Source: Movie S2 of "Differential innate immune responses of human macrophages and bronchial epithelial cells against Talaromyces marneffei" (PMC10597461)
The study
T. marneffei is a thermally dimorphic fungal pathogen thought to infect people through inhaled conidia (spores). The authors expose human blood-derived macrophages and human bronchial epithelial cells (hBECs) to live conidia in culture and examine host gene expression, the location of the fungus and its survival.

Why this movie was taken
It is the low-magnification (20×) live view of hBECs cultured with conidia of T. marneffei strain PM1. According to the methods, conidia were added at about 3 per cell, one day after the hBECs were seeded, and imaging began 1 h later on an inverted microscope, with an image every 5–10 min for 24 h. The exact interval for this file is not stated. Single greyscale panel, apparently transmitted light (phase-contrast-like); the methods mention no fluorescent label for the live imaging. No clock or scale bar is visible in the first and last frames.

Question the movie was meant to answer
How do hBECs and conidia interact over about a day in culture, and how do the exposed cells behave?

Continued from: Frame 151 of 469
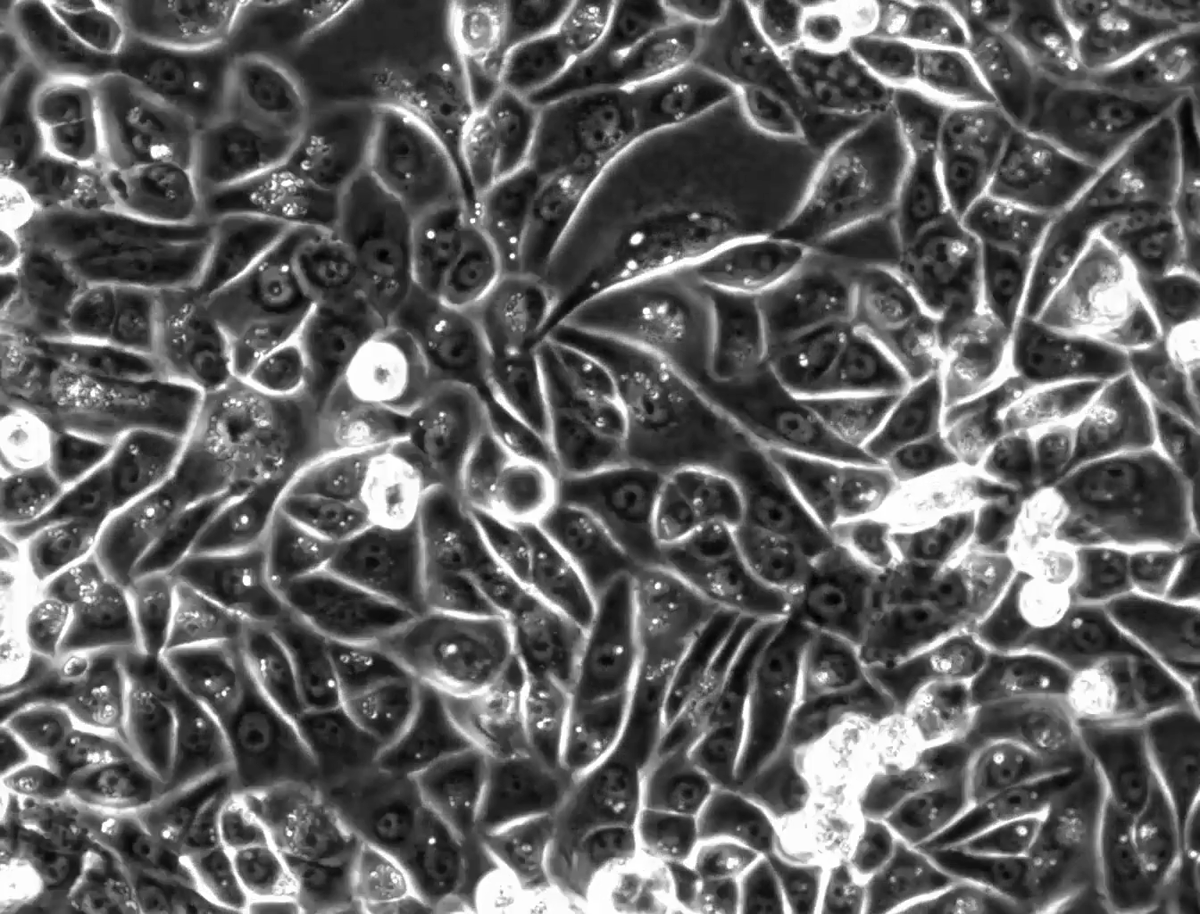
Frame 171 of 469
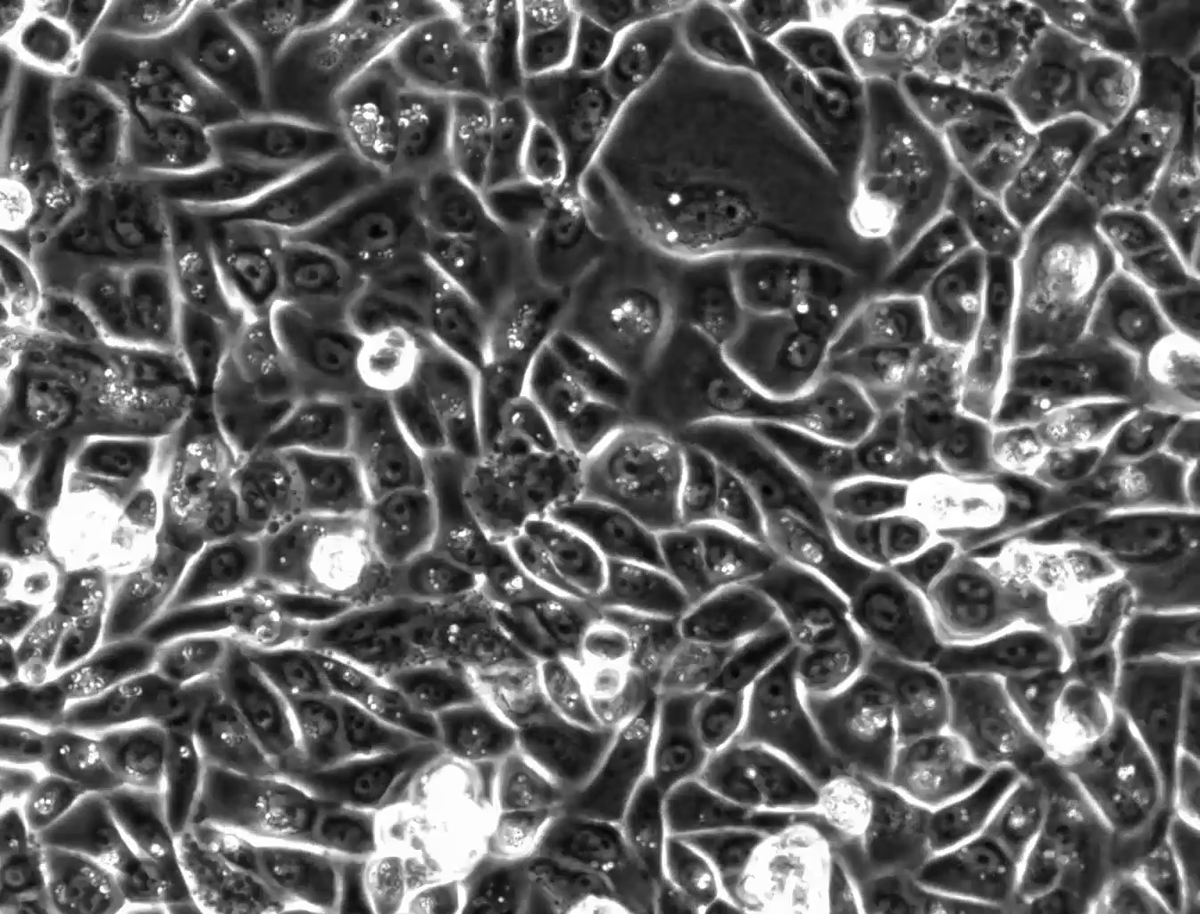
The epithelium goes through a burst of division. The oval cell that was rounding beside the left-centre sphere splits in two, confirming mitosis. The spindle-shaped cell beneath the large central cell also rounds and splits, as does a sphere arising lower in the sheet. Recovery is uneven: beneath the large cell, one daughter stays a bright granular ball while its partner dims beside a granule-rich neighbour. The left-centre sphere is still undivided, which favours arrest or detachment.

Soon after the first division, lobed blebs surround the daughters, and a dark-vesicled patch occupies their site. At least some of these patches may therefore come from membrane blebbing as daughters re-spread. Another ring of large vesicles, with no division seen there, quickly breaks up into small dots, so mitosis is not the only trigger.

The large central cell withdraws its pointed tail and becomes a broad polygon. Its nucleus and two main remaining bright bodies lie within one continuous margin, supporting the lamella as its own. On the left, rounded or dying cells gather into a larger clump. Conidia-like dots remain compact and often perinuclear, without visible germ tubes.

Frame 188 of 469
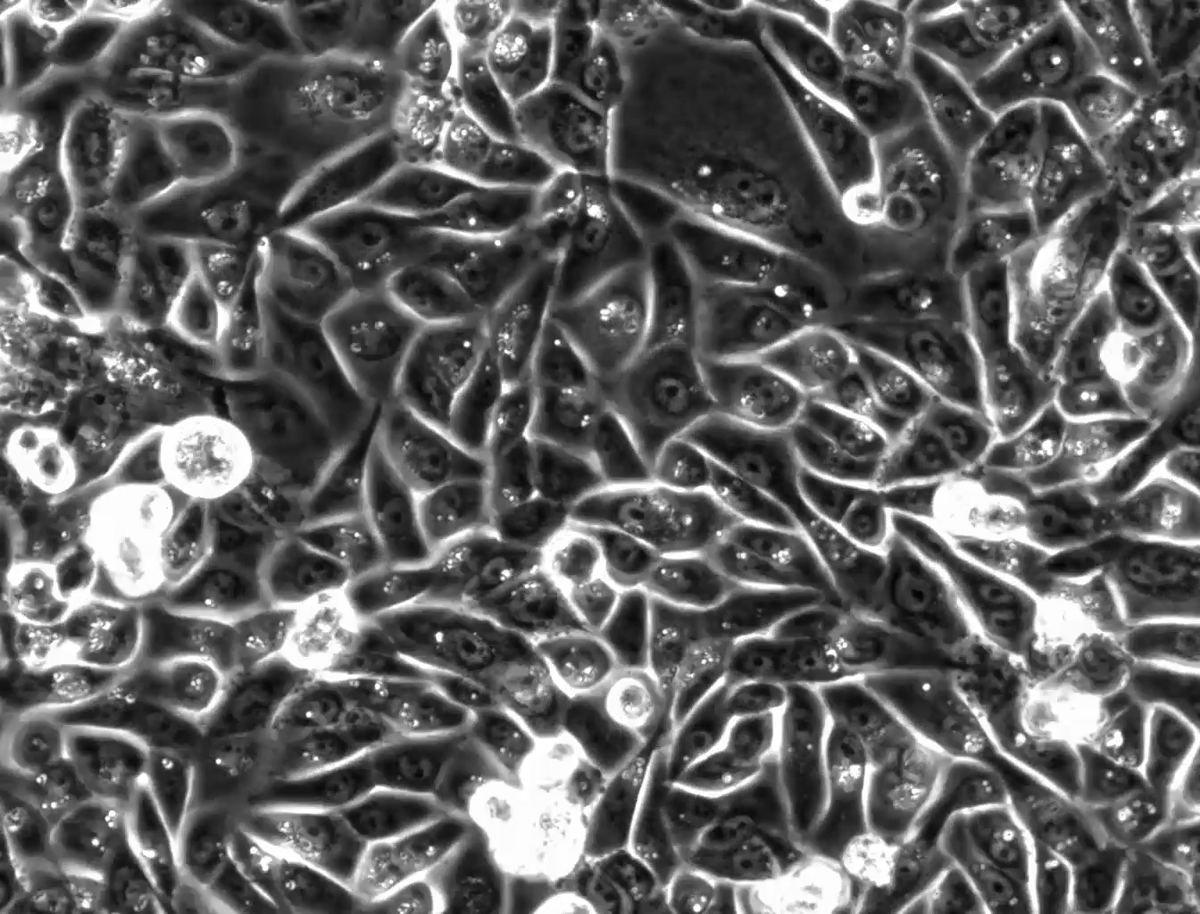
The left-centre sphere recovers without dividing. After staying round through many images, it abruptly flattens into one polygonal cell carrying a few conidia-like dots. Slippage out of a prolonged mitosis or renewed adhesion of a detached cell would both fit, and death no longer does.

Beside the left clump, a tall, stretched cell carrying conidia-like granules pulls in abruptly, and a large sphere with a granular interior appears in its place. It stays round without dividing, so delayed mitosis and detachment are both possible.

Proliferation continues: a cell in the upper-left corner becomes a rounded pair, which then merges into the sheet. Below the centre, the joined daughters appear to separate, one losing its roundness sooner. At the edge of the large central cell the earlier daughters fare differently: the bright ball resolves into two rings, one still bright at the granule-rich neighbour's edge and one lying within that neighbour's outline. The neighbour may be engulfing a daughter, although overlap is possible.

Another thin, broad cell spreads in the upper left, while the large central cell narrows. Earlier dark-vesicled patches resolve and one appears beside the right-hand aggregate, again supporting transience. Conidia-like dots remain compact, without visible germ tubes.

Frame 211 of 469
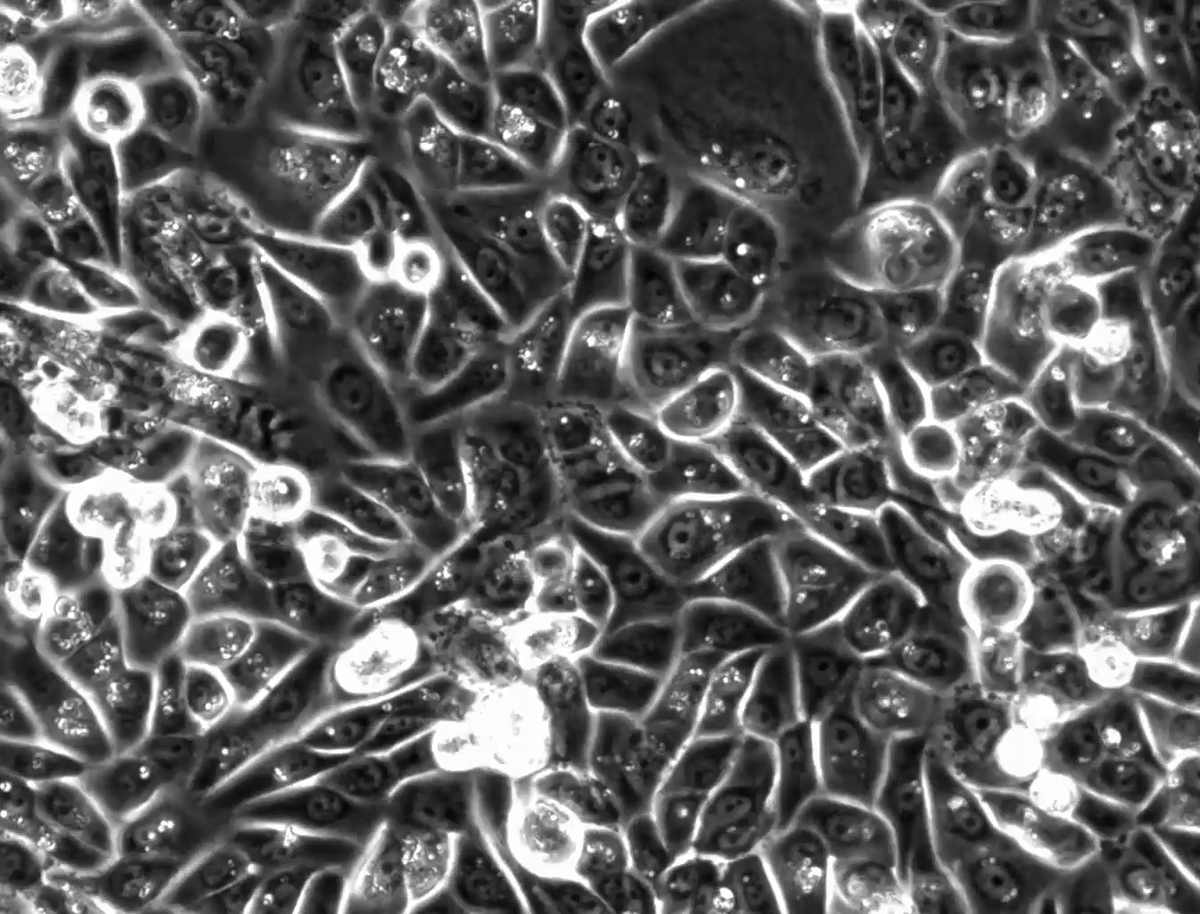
The epithelium continues to proliferate. A dark-centred sphere beside the left-centre bright cell splits into paired small cells, as does another between the upper-left thin cell and the central sheet. Several new spheres are present by the end, probably entering mitosis. The large granular sphere I described as undivided becomes lobed and then two bodies, one apparently flattening, so delayed division now fits, though blebbing or an overlapping neighbour could mimic it.

Above the lower-centre aggregate, a cell fringed by dark vesicles regains a smooth outline around a visible nucleus and then arches up; a vesicled patch later reappears there. Repeated reversible blebbing or fluid release fits better than lysis.

The large thin cell keeps its lamella and its two bright bodies beside the nucleus, still favouring internal cargo. To its right, the granule-rich neighbour curls around round inclusions at the place where the two post-mitotic rings had lain. Engulfment of one or both daughters is therefore a serious possibility; in bronchial epithelial cultures, dividing cells can enter adherent neighbours (PMC5505699, when Cdc42 is depleted). Vacuoles or overlap remain open. Conidia-like dots remain compact, without visible germ tubes.

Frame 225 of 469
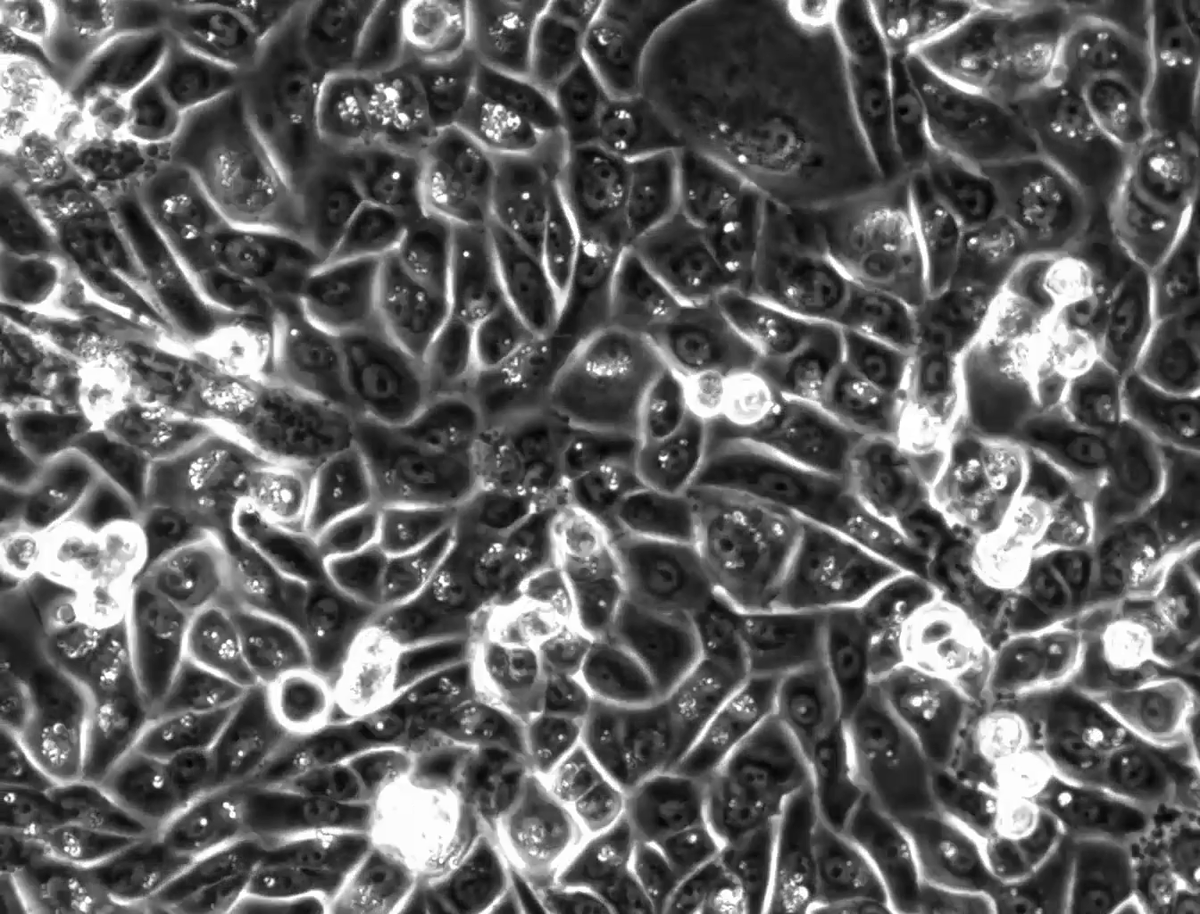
The epithelium continues to divide and, in places, blebs heavily as divisions finish. In the upper left, the dark-centred sphere elongates and splits, then breaks into several lobes beside a bright clump, and a dark-vesicled patch appears next to it. This strengthens the link between some patches and blebbing after mitosis. Near the centre, an oval cell rounds, holds that shape and becomes two joined bodies. On the right, the small sphere beside the aggregate also splits, whereas the larger one below it stays round, brightens and only becomes double-ringed by the end, so its division is delayed or failing. The earlier pair left of the central sheet flattens, and an elongated cell beside the bright lower-left cell becomes a sphere, probably entering mitosis.

The curled cell with inclusions has re-spread without dividing, its inclusions still visible, so its rounding was reversible. The far upper-right vesicled patch gives way to smooth-edged cells, while another emerges at the lower right. The lower-centre aggregate compacts into a ball, as loosely held or dying cells might.

Some cells carry dense clusters of refractile, conidia-like bodies near the nucleus, but fungal growth cannot be separated from regrouping or host vesicles. No germ tubes are evident.

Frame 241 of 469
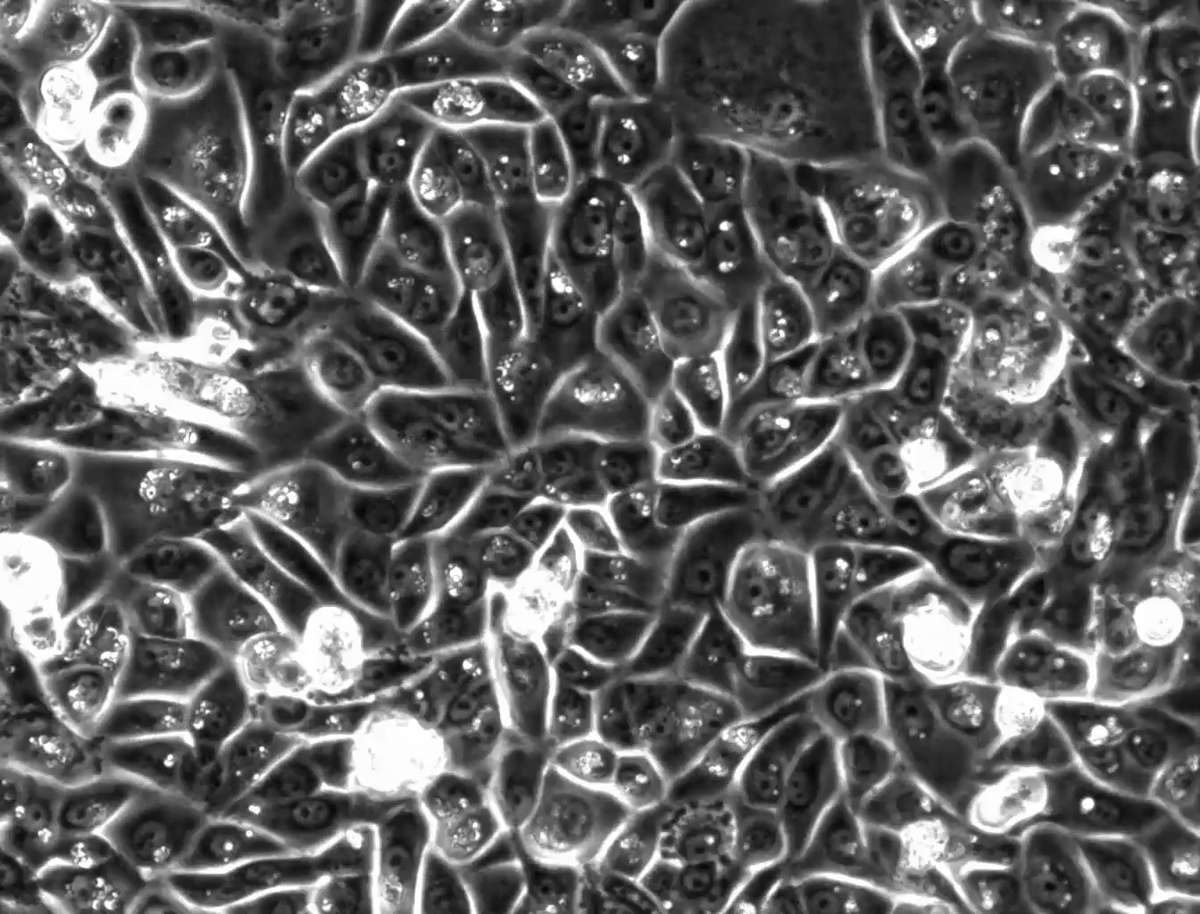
The epithelium completes two divisions begun earlier. Beside the bright lower-left cell, the smooth sphere splits into joined daughters, which soon sprout small blebs, lose their roundness and flatten with a few dark vesicles at their margins. This directly supports blebbing during post-mitotic re-spreading as one source of those vesicles. The central pair re-spreads unevenly: one daughter becomes angular while its partner is still round, and both then join the sheet as small polygons. Such delays probably reflect when each daughter regains adhesion.

The upper-right aggregate breaks apart. One sphere separates while the rest merges into a large granular mass that dims as dark vesicles appear beside it; partial re-spreading and degeneration are both possible. Cells at mid-left contract and arch into a bright ridge. At the lower centre, dark vesicles now ring a visible nucleus, with no division seen there.

Conidia-like clusters stay perinuclear and compact, without visible germ tubes, even as their carrier cells elongate.

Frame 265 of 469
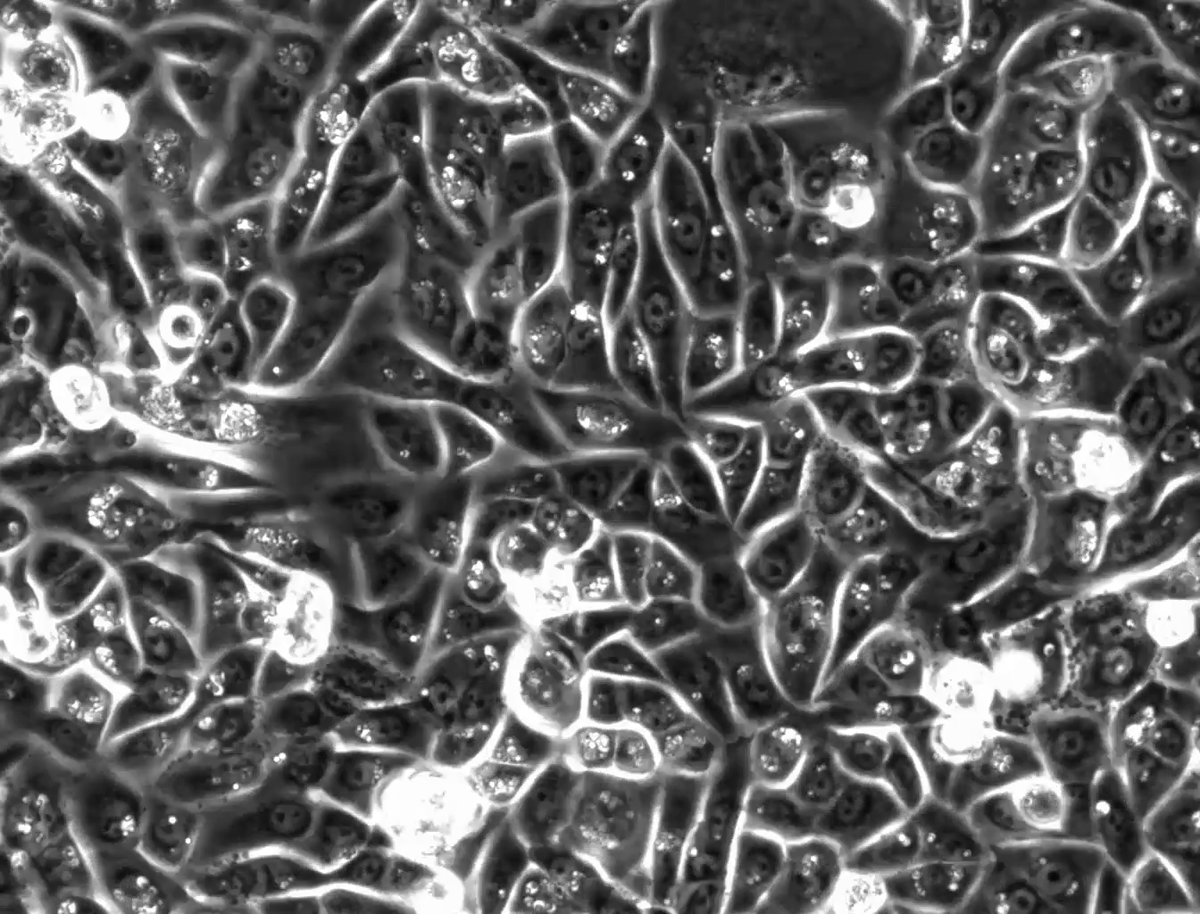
Several contracted cells regain adhesion and re-spread. The bright ridge at mid-left breaks up: one rounded body separates, and the remaining cells flatten, revealing two dense granule clusters beside a broad, thin fan, probably an actin-driven lamella. The large granular mass at the upper right gives way to smooth-edged cells with bright inclusions, so re-spreading now fits better than the degeneration I also considered. The sphere that had separated from it flattens too.

Below the central bright aggregate, a slender cell's site becomes dark-vesicled, then holds an upright, curved-edged cell with a visible nucleus, again suggesting reversible blebbing. The lower-centre vesicle ring also resolves.

Below the large thin cell, a round granular body within the outline of the inclusion-bearing cell brightens into a compact ball. The host's granules and its other round inclusion stay flat beside it, so the host itself has not contracted. A previously engulfed cell coming out, or an overlapping neighbour rounding up, could explain this. Beside the lower-left bright body, the curled cell shows a large round inclusion, then loses its separate outline as the body enlarges, through overlap or merging. Conidia-like clusters remain perinuclear, without visible germ tubes.

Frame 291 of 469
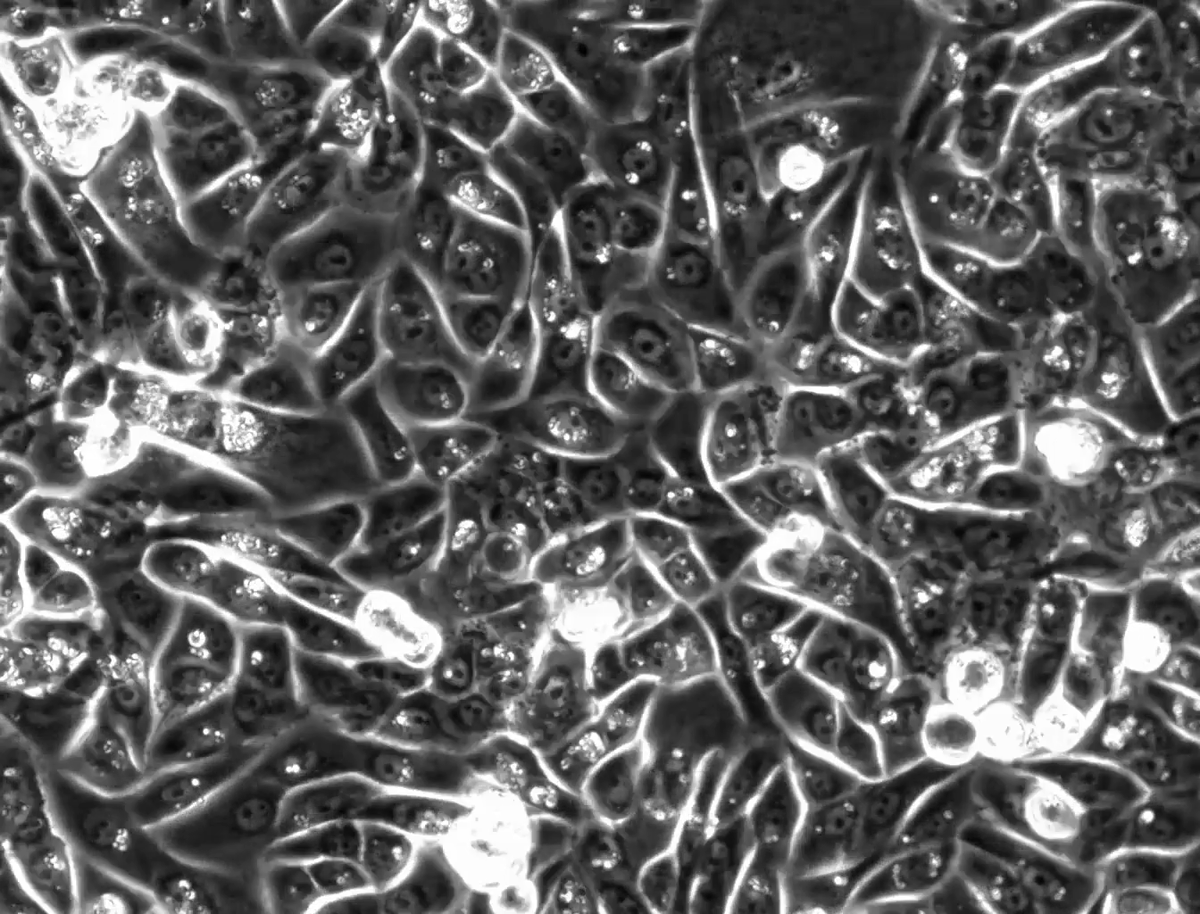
The epithelium releases local tension, and the upright cell below the central bright aggregate shows how. Its bright-edged dome narrows into a column, then abruptly gives way to a dense crowd of dark vesicles. By the end most are gone and a flat cell with a visible nucleus occupies the site. This arch-collapse-flatten order again favours reversible blebbing, or fluid pockets released between cells, over lysis. The aggregate above loosens at its upper side, leaving a vesicled patch around a dimming round body, probably a cell re-spreading or degenerating.

Division has not stopped. To the right, a cell rounds into a smooth, dark-centred sphere against a granule-rich neighbour, holds that shape, then splits into two joined rings. By the end one daughter is a bright ball and the other a crescent pressed to the neighbour. The compact sphere below the large thin cell remains undivided, so detachment or injury is likelier than early mitosis. Rounded cells at the lower right regroup into a chain.

The fan-shaped cell narrows, but its two dense granule clusters stay together. Conidia-like dots still show no germ tubes.

